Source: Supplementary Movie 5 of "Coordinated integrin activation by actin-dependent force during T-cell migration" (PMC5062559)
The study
The authors put fluorescent tension sensors into the integrin LFA-1 (αLβ2), which binds ICAM-1, express them in Jurkat T cells (human line) that also keep their normal LFA-1, and film the cells crawling on coated glass.

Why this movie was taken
To follow actin in cells with different sensor constructs. Cells express Lifeact-mCherry, which labels F-actin (grey; brighter means more labelled actin near the glass), imaged by TIRF at 37 °C with the chemokine SDF-1α. Clips follow one another after title cards (the first reads "Movie 5a"). Constructs in the experiment include β2-TS3, β2-TS5, the control β2-cTerm, and TS5 with F754A or F766A, mutations meant to block talin or kindlin binding; which ones appear is unsure apart from the labels. The caption says ICAM-1, but the last clip is labelled bTS5 on a-CD43, an antibody coating for adhesion without integrins. One frame per second; clock in the upper left, reaching 120 s in the last clip. Scale bar 5 µm.

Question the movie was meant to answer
How does actin move within the cells, and does this differ between constructs or coatings?

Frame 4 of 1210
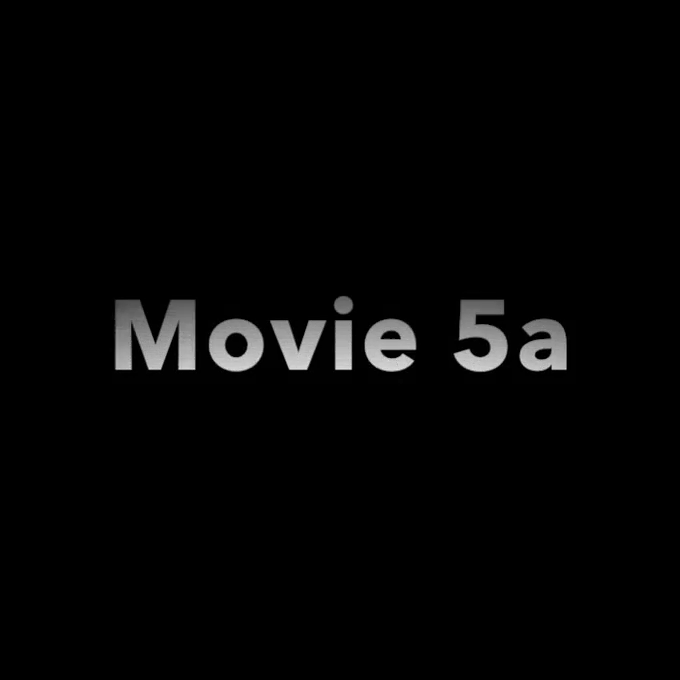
The system is a Jurkat T cell crawling on ligand-coated glass, where the adhesion receptor LFA-1 links the substrate to the cell's actin. Outside the cell, LFA-1 binds ICAM-1; inside, the β2 tail can bind talin, which attaches it to F-actin, and kindlin, which supports activation. In migrating T cells generally, Arp2/3-driven polymerisation pushes against the membrane of a thin lamellipod at the front, and the resistance of the membrane drives the network rearward as retrograde flow, while myosin II contracts the cell body and rear. SDF-1α, acting through CXCR4, promotes both polarity and integrin activation. If engaged LFA-1 grips the flowing network, the flow should pull on the integrin and be slowed by it, turning polymerisation into forward movement.

The experiment asks whether the actin network moves in the same way when cells carry different β2 sensors, or when anti-CD43 holds the cell without integrin ligand. Because endogenous LFA-1 remains, a mutant sensor may fail to bear load while actin flow stays normal.

No cell is visible yet: the frame holds only the "Movie 5a" title, so it gives no evidence about construct, polarity or actin flow.

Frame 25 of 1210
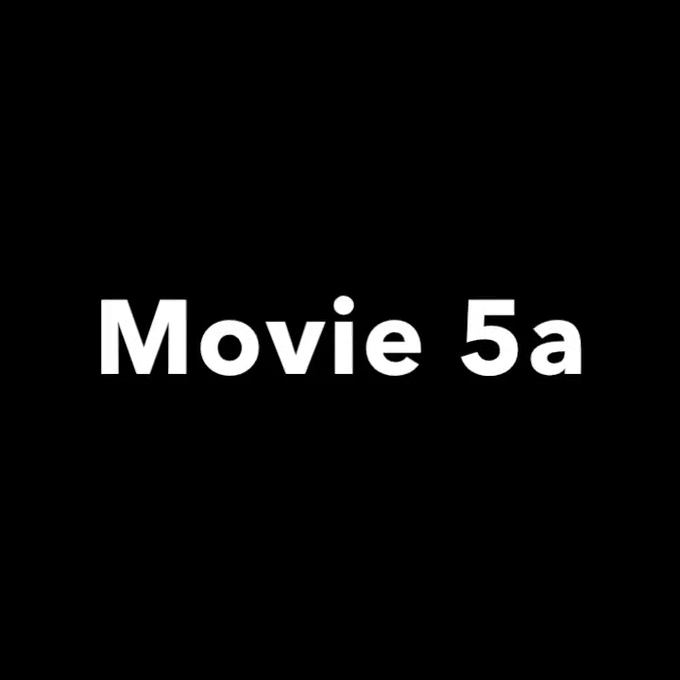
No T cell has come into view yet: the title card still fills the movie, so this interval says nothing about actin, polarity or adhesion, and the construct in the first clip remains unknown.

When the cell appears, two motions will need separating. The cell's leading edge moves relative to the glass, while the F-actin behind it may stay still or slide rearward relative to the same glass. In crawling cells generally, polymerisation at the front roughly equals edge advance plus retrograde flow, so a well-gripped network would stay nearly fixed to the substrate as the edge moves on, and a slipping one would carry its Lifeact-marked features backward. Lifeact binds and releases filaments within seconds, so only features that persist over several one-second frames can report movement of the network; brightening or fading alone could instead be assembly, disassembly or membrane lifting out of the TIRF field.

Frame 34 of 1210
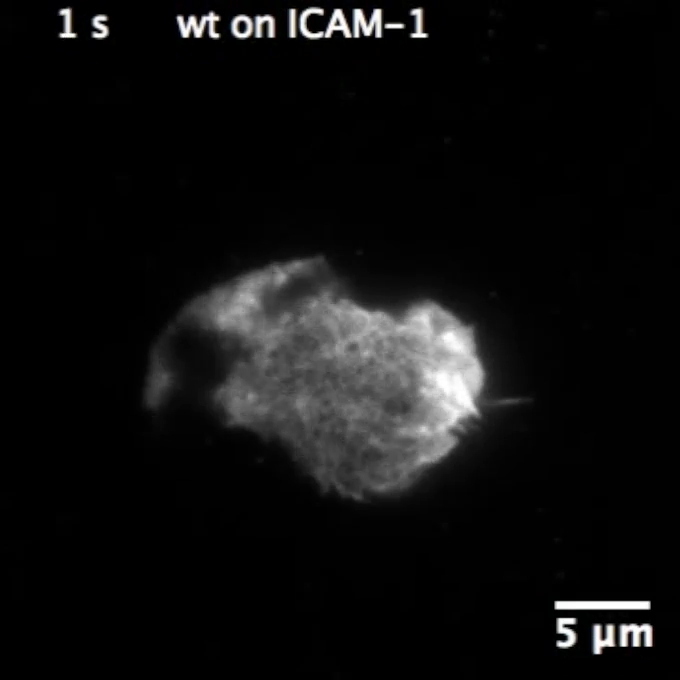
A T cell labelled "wt" is attached to ICAM-1, and F-actin lines much of the underside within TIRF range, giving a footprint about 18 µm long. "Wt" probably means unmodified LFA-1, making this cell the baseline for the sensor constructs, though the label does not say so.

The actin is already asymmetric. A fine meshwork fills the middle, probably cortex pressed to the glass. One end carries dense, bright actin with short spikes and a thin fibre, while the other spreads into a curved sheet partly separated from the body by a dark gap. That gap could be sparse actin or membrane arched off the glass.

The sheet may be the lamellipodium and the fibre a retraction fibre left at the rear, but a filopodium at an actin-rich front would fit too. With the clock at 1 s, neither direction of travel nor actin flow can be read yet; whichever edge advances will settle the polarity.

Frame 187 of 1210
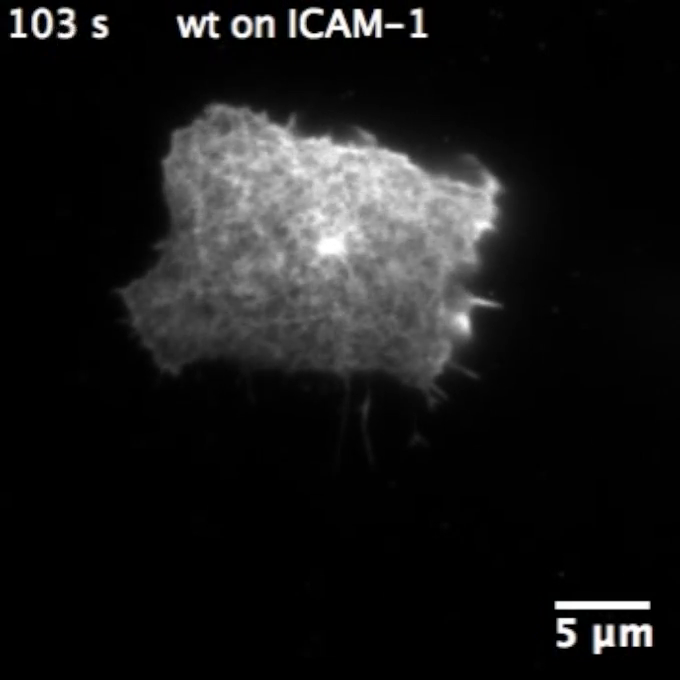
The T cell crawls by pushing a lamellipodium ahead over an actin network that hardly slides, then drawing its body up behind it. The curved sheet is the front: its edge advances about 8 µm by 53 s, then nearly stalls after 69 s. The opposite edge lags at first, then moves about 6 µm in the same direction, leaving thin retraction fibres on the glass. The earlier spiky, fibre-bearing end therefore lay along the flank, not at the rear.

The meshwork behind the front stays almost fixed to the glass: its features move at roughly 10 nm/s or less with no shared direction, while the edge advances at about 150 nm/s. Polymerisation is therefore turned almost wholly into protrusion, as expected if engaged LFA-1 grips the network. In Jurkat cells on ICAM-1, flow near the leading edge was measured at 17 nm/s (PMC5725580).

The gap behind the front narrows, reopens, and is filled with F-actin meshwork by 85 s, probably because the front touches down ahead of arched membrane. Bright actin foci appear at different sites at 69, 85 and 103 s, some with radiating filaments. They could be local Arp2/3 bursts or podosome-like protrusions.

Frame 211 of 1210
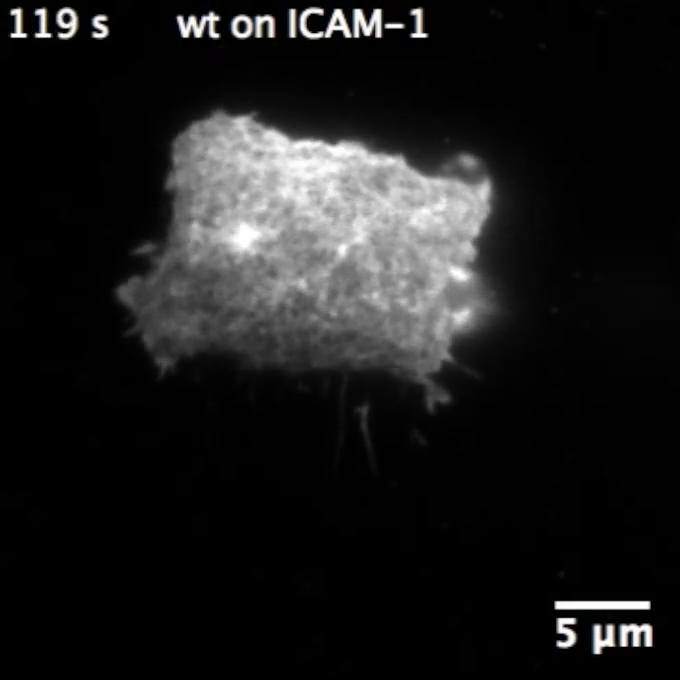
The T cell has paused rather than crawled on, although its actin keeps turning over. The front slips back by roughly half a micrometre at one corner, while the rear and its retraction fibres hardly move, so the footprint stays anchored to ICAM-1 without net advance. The meshwork still does not flow: its features remain within about 10 nm/s of stationary, with almost no net movement. The stall therefore does not come from the network slipping backward as fast as it grows; assembly at the edge has probably slowed instead.

The central F-actin focus persists to 111 s, then shrinks to a speck by 117 s. A new focus assembles about 5 µm away and is brighter by 119 s. Both are visible at 117 s, so this is disassembly at one site and assembly at another, not one focus travelling. Actin can thus be replaced locally within a network that stays gripped.

Along one flank, a spike gives way to a hazy rounded protrusion with bright actin at its base, and a thin loop rises at a front corner. These are probably ruffles or blebs lifting off the glass, where the cell is less well attached.

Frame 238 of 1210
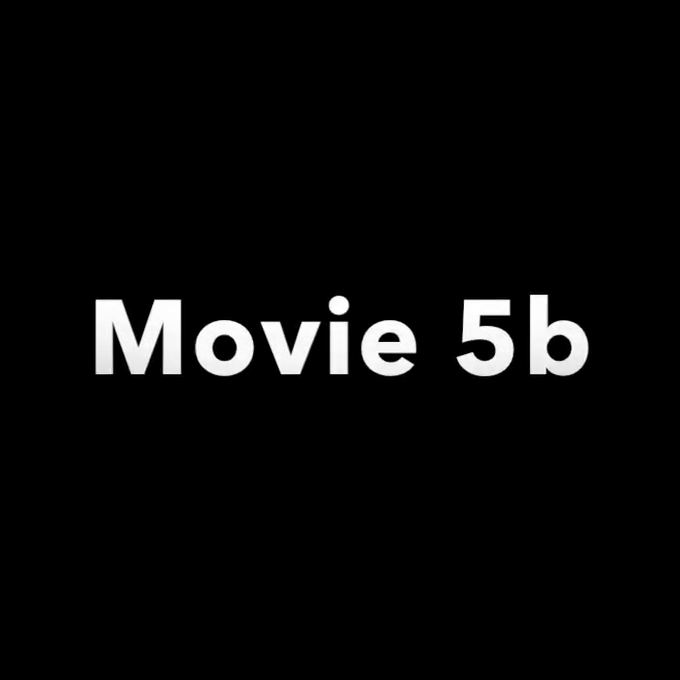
The wt T cell leaves view because its clip ends near 119 s, not because it detaches, and the title "Movie 5b" brings no cell yet. This interval therefore adds nothing about actin, and the next construct and coating are still unknown.

The wt cell leaves a baseline of one cell that advanced, then stalled while its actin foci kept assembling and disassembling on an anchored footprint. If the next cell carries a β2 sensor, a similar sheet-like front and fine meshwork would suggest that the inserted sensor does not grossly disturb actin organisation, though endogenous LFA-1 could mask a defect. Faster rearward movement of persistent F-actin features relative to the glass would instead fit weaker coupling between the integrin and actin, but also faster polymerisation or stronger myosin contraction. Because T cells alternate between crawling and pausing, a difference in speed between single cells would be weak evidence for an effect of the construct.

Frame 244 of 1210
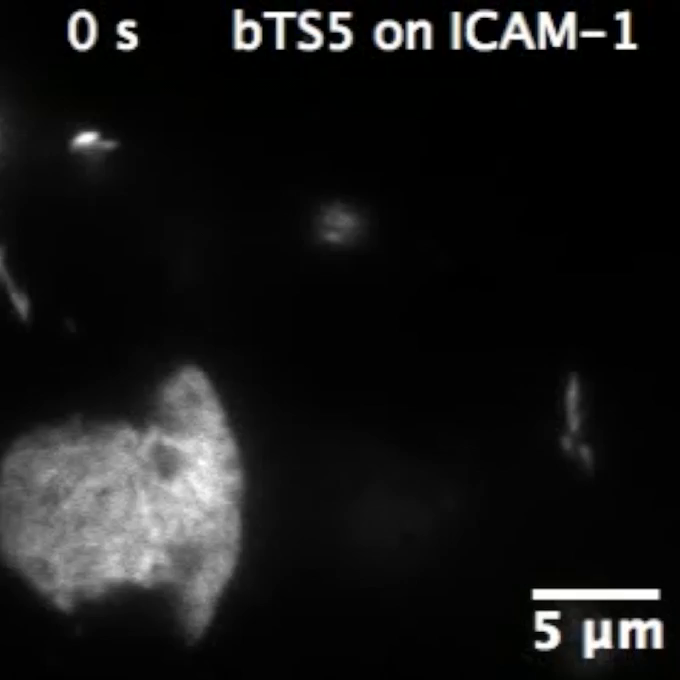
A T cell carrying the LFA-1 tension sensor (bTS5, presumably β2-TS5) adheres to ICAM-1 and already looks polarised, with a smooth crescent of F-actin about 11 µm across at one end of a rounder body. The crescent is probably its lamellipodium, judging from the similar sheet that advanced in the wt cell, but the clock still reads 0 s, so neither travel nor actin flow can be read.

A fine actin meshwork runs through body and crescent, brightest a micrometre or two behind the curved edge. Two dark patches where crescent meets body resemble, on a smaller scale, the gap in the wt cell, and could again be arched membrane or sparse actin. The sensor therefore does not grossly disrupt actin organisation in this cell, though endogenous LFA-1 may help.

Isolated actin-rich streaks and patches elsewhere on the glass are probably membrane fragments left by other cells, or contacts of cells lying mostly above TIRF range.

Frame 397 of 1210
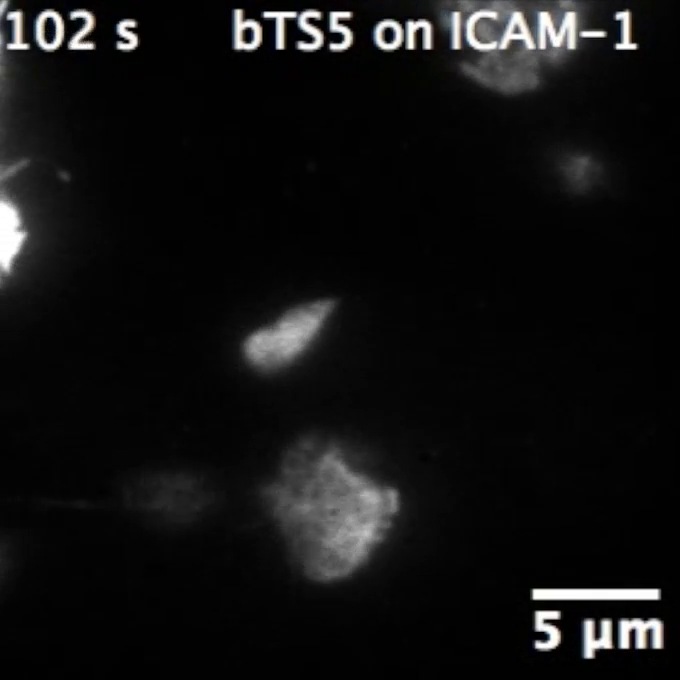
The bTS5 T cell crawls by placing its lamellipodium on ICAM-1 ahead of the body, then loses much of that contact. The front advances almost 8 µm in 68 s at a nearly steady 110 nm/s, while the rear follows about 10 µm by 102 s. Behind the advancing edge the F-actin meshwork stays almost fixed to the glass, at about 10 nm/s with little shared direction. This cell therefore grips its network as firmly as the wt cell did, and the inserted sensor causes no visible slip, though endogenous LFA-1 may do much of the gripping.

The crescent narrows to a patch by 34 s and appears as a separate strip farther ahead at 52 s. Front and body form one footprint again at 68 s, supporting repeated touchdown with arched membrane between. By 84 s the front contact is gone, and by 102 s the footprint has shrunk to roughly 5–6 µm. The cell has probably partly lifted. A new actin-rich contact grows beside it after 84 s, perhaps a redirected lamellipodium or another cell. A faint patch and fibre behind may be its tail.

One isolated streak is displaced progressively with a faint patch trailing it, better fitting a neighbour's front and rear contacts than the left-behind fragment suggested earlier.

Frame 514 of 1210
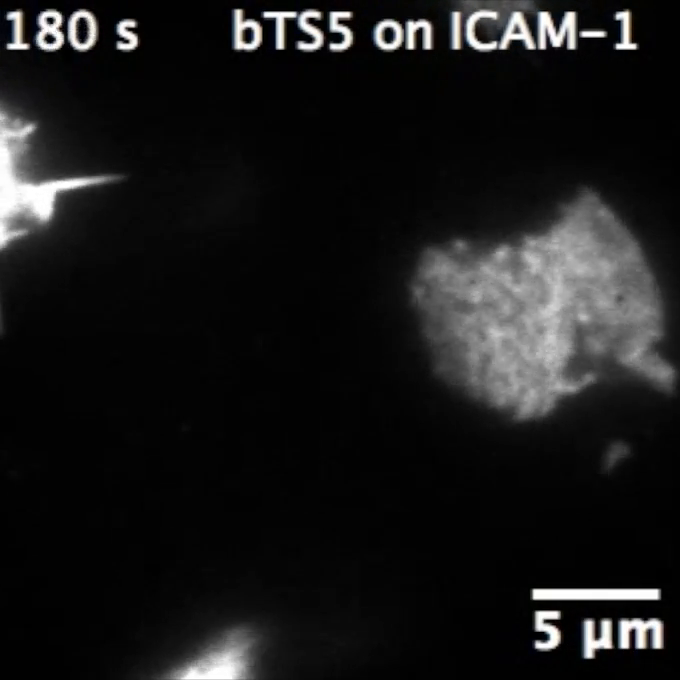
The bTS5 T cell turns by building a new lamellipodium to one side and transferring its adhesion to it. The contact beside the shrunken footprint was therefore this cell's redirected front, not another cell: by 116 s it is a thin F-actin arc joined to the old footprint by a narrow strand, and by 128 s a continuous meshwork connects them. The arc broadens into a sheet by 140 s, and the old footprint is drawn in or peels off by 154 s, leaving one compact footprint.

The front then keeps advancing, about 5 µm from 140 to 180 s, while the rear follows by roughly 3.5 µm, probably through myosin contraction and release of LFA-1 bonds. A gap opens behind the front at 168 s and is partly refilled by 180 s, again fitting touchdown ahead of arched membrane.

The meshwork laid down behind the new front again stays nearly fixed, moving about 10–15 nm/s without a common direction while the edge advances at about 130 nm/s. The cell has therefore rebuilt not only its contact but also its grip on actin, so little of the new polymerisation is lost as retrograde flow.

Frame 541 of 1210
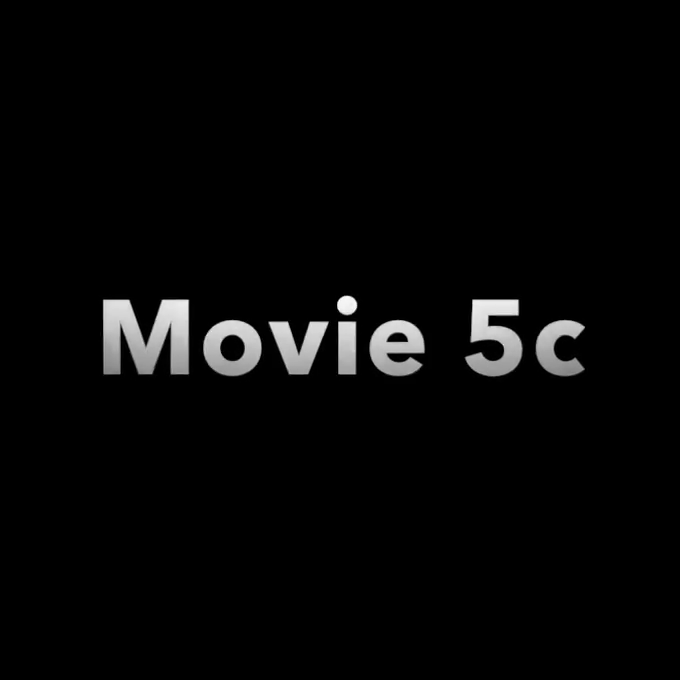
The bTS5 T cell was still attached to ICAM-1 and polarised when its clip ended at 180 s. The "Movie 5c" title that follows shows no cell, so this interval adds nothing about actin, and the next construct and coating are unknown.

The first two clips show that one wt cell and one bTS5 cell both spread sheet-like fronts, carry a fine F-actin meshwork and move by advancing the front before the rear. The wt cell stalled, while the bTS5 cell lost contact, turned and moved on; with one cell each, this could be ordinary variation between cells.

If the next cell carries F754A or F766A, the mutant β2 tail should couple poorly through talin or kindlin, yet endogenous LFA-1 could still hold the actin network. Normal crawling would then not show that the mutant integrin bears force. A different coating would instead test the adhesion itself.

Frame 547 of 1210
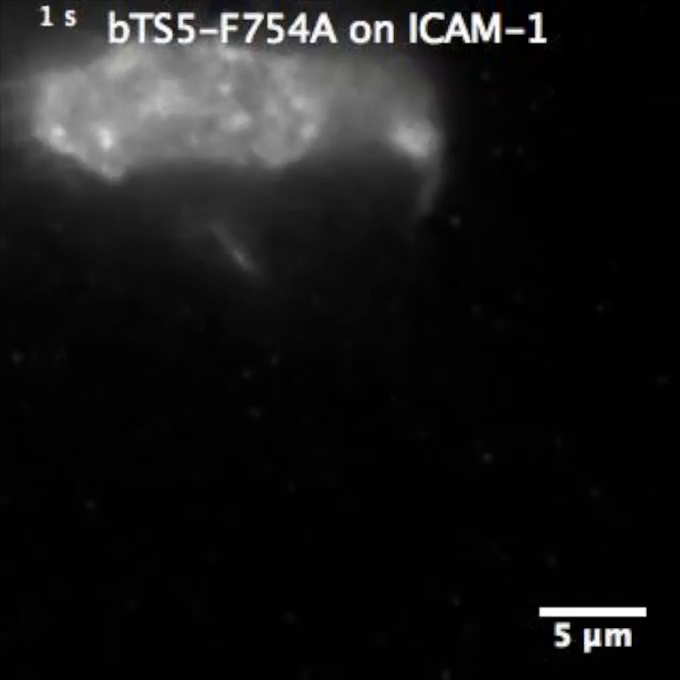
A T cell carrying the bTS5-F754A sensor is attached to ICAM-1, with F-actin across a broad contact about 13 µm long. F754 lies in the membrane-proximal NPLF motif of β2, the usual talin site, so this sensor should couple poorly to actin. The contact itself is no surprise, as endogenous LFA-1 can still bind talin and ICAM-1.

The meshwork is studded with actin-rich foci, several near the margin, resembling the local assemblies in the wt cell. At one end a hazy zone leads to a separate bright patch with a curved, tapering edge. The haze is probably cell body arched above the glass, and the patch a second contact, either a lamellipodium touching down or a tail still attached. A detached-looking fibre about 3 µm long beside the cell may be a retraction fibre or a filopodium tip.

At 1 s, neither polarity nor flow can be read; tracking the foci against the glass could help if they persist.

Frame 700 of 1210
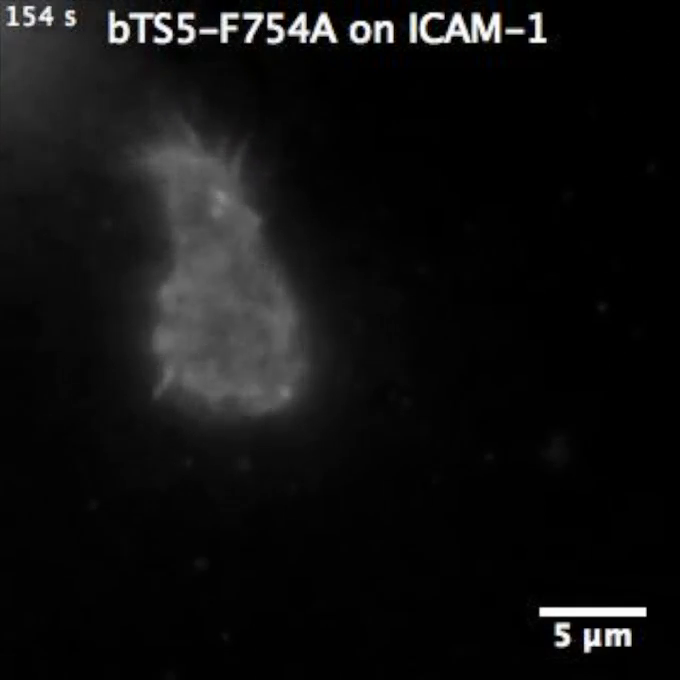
The bTS5-F754A T cell turns roughly at right angles to its long contact by building a new front and moving its adhesion onto it. The earlier fibre was the new front's first touchdown, not a retraction fibre: it widens into a bright F-actin patch by 10–19 s, and by 40 s a narrow stalk joins it to the body, with a hazy mass beyond it that is probably cell still above the glass. The stalk tip spreads into a rounded pad by about 100 s; the front advances about 5 µm between 52 and 154 s, slowing toward the end.

Meanwhile the old contact narrows to a tail trailing spiky retraction fibres. Actin concentrates at its retracting flank from about 67 to 121 s and is gone by 136 s, probably reflecting myosin-driven compaction before release, although folded membrane would also look bright.

The clearest network movement is at the rear, where the tail meshwork is pulled toward the front at up to about 60 nm/s as it releases. In the front third no rearward slide above about 15 nm/s stands out, though its faint texture is noisy. The talin-site mutant therefore does not visibly loosen the cell's grip, probably because endogenous LFA-1 supplies it.

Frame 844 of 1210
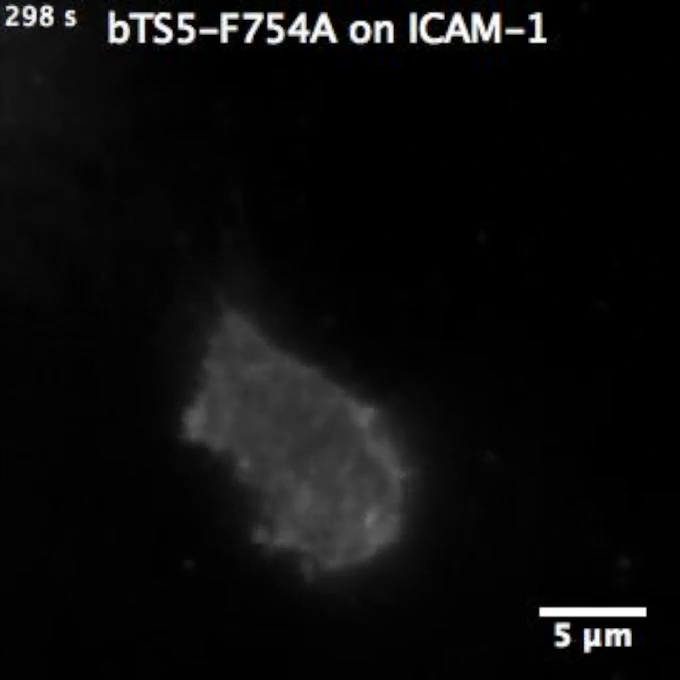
The bTS5-F754A T cell now crawls as one continuous footprint while it steers obliquely, its tail catching up slightly with its front. From 154 to 298 s the front advances about 8 µm, pausing near 202–226 s, and the rear follows by roughly 9–10 µm, so the footprint shortens a little. The tail narrows and leaves thin retraction fibres that fade by 226 s, so attachments to ICAM-1 are probably released at least as fast as new ones form.

From about 211 s an actin-rich strip and patch touch the glass a few micrometres ahead of the main front. Contacts there shift by 250 s, with a faint curved edge beside them, and are gone by 298 s, while the main footprint grows past them to one side. They are probably parts of a raised lamellipodium probing ICAM-1, with most touchdowns lost or absorbed.

The F-actin in the front third stays within about 15 nm/s of stationary, while the middle is drawn forward at roughly 10–40 nm/s, probably by contraction against the gripped front. Expressing the talin-site mutant therefore does not prevent sustained crawling or produce clear slip at the front.

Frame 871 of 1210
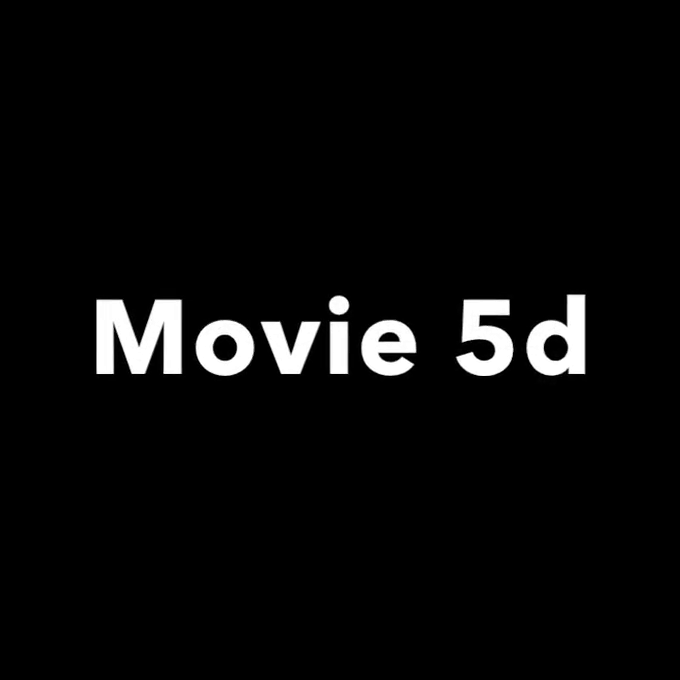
The bTS5-F754A T cell was still spread on ICAM-1 at 298 s, so its disappearance marks the end of the clip rather than detachment. The "Movie 5d" title shows no cell and adds nothing about actin; the next construct and coating are unknown.

So far one wt, one bTS5 and one F754A cell have each shown a fine F-actin meshwork, a sheet-like front and a trailing rear. The simplest reading is that sensor expression leaves the crawling machinery working, with endogenous LFA-1 probably supplying the grip.

If F766A follows, it alters the membrane-distal NPKF motif, part of the kindlin site, and the same endogenous LFA-1 could mask a defect. Anti-CD43 would be the sharper test, because it holds the cell without integrin ligand. If engaged LFA-1 restrains the network, F-actin there should slide rearward with little advance. CD43 can itself link to actin through ERM proteins in lymphocytes, so some drag could remain.

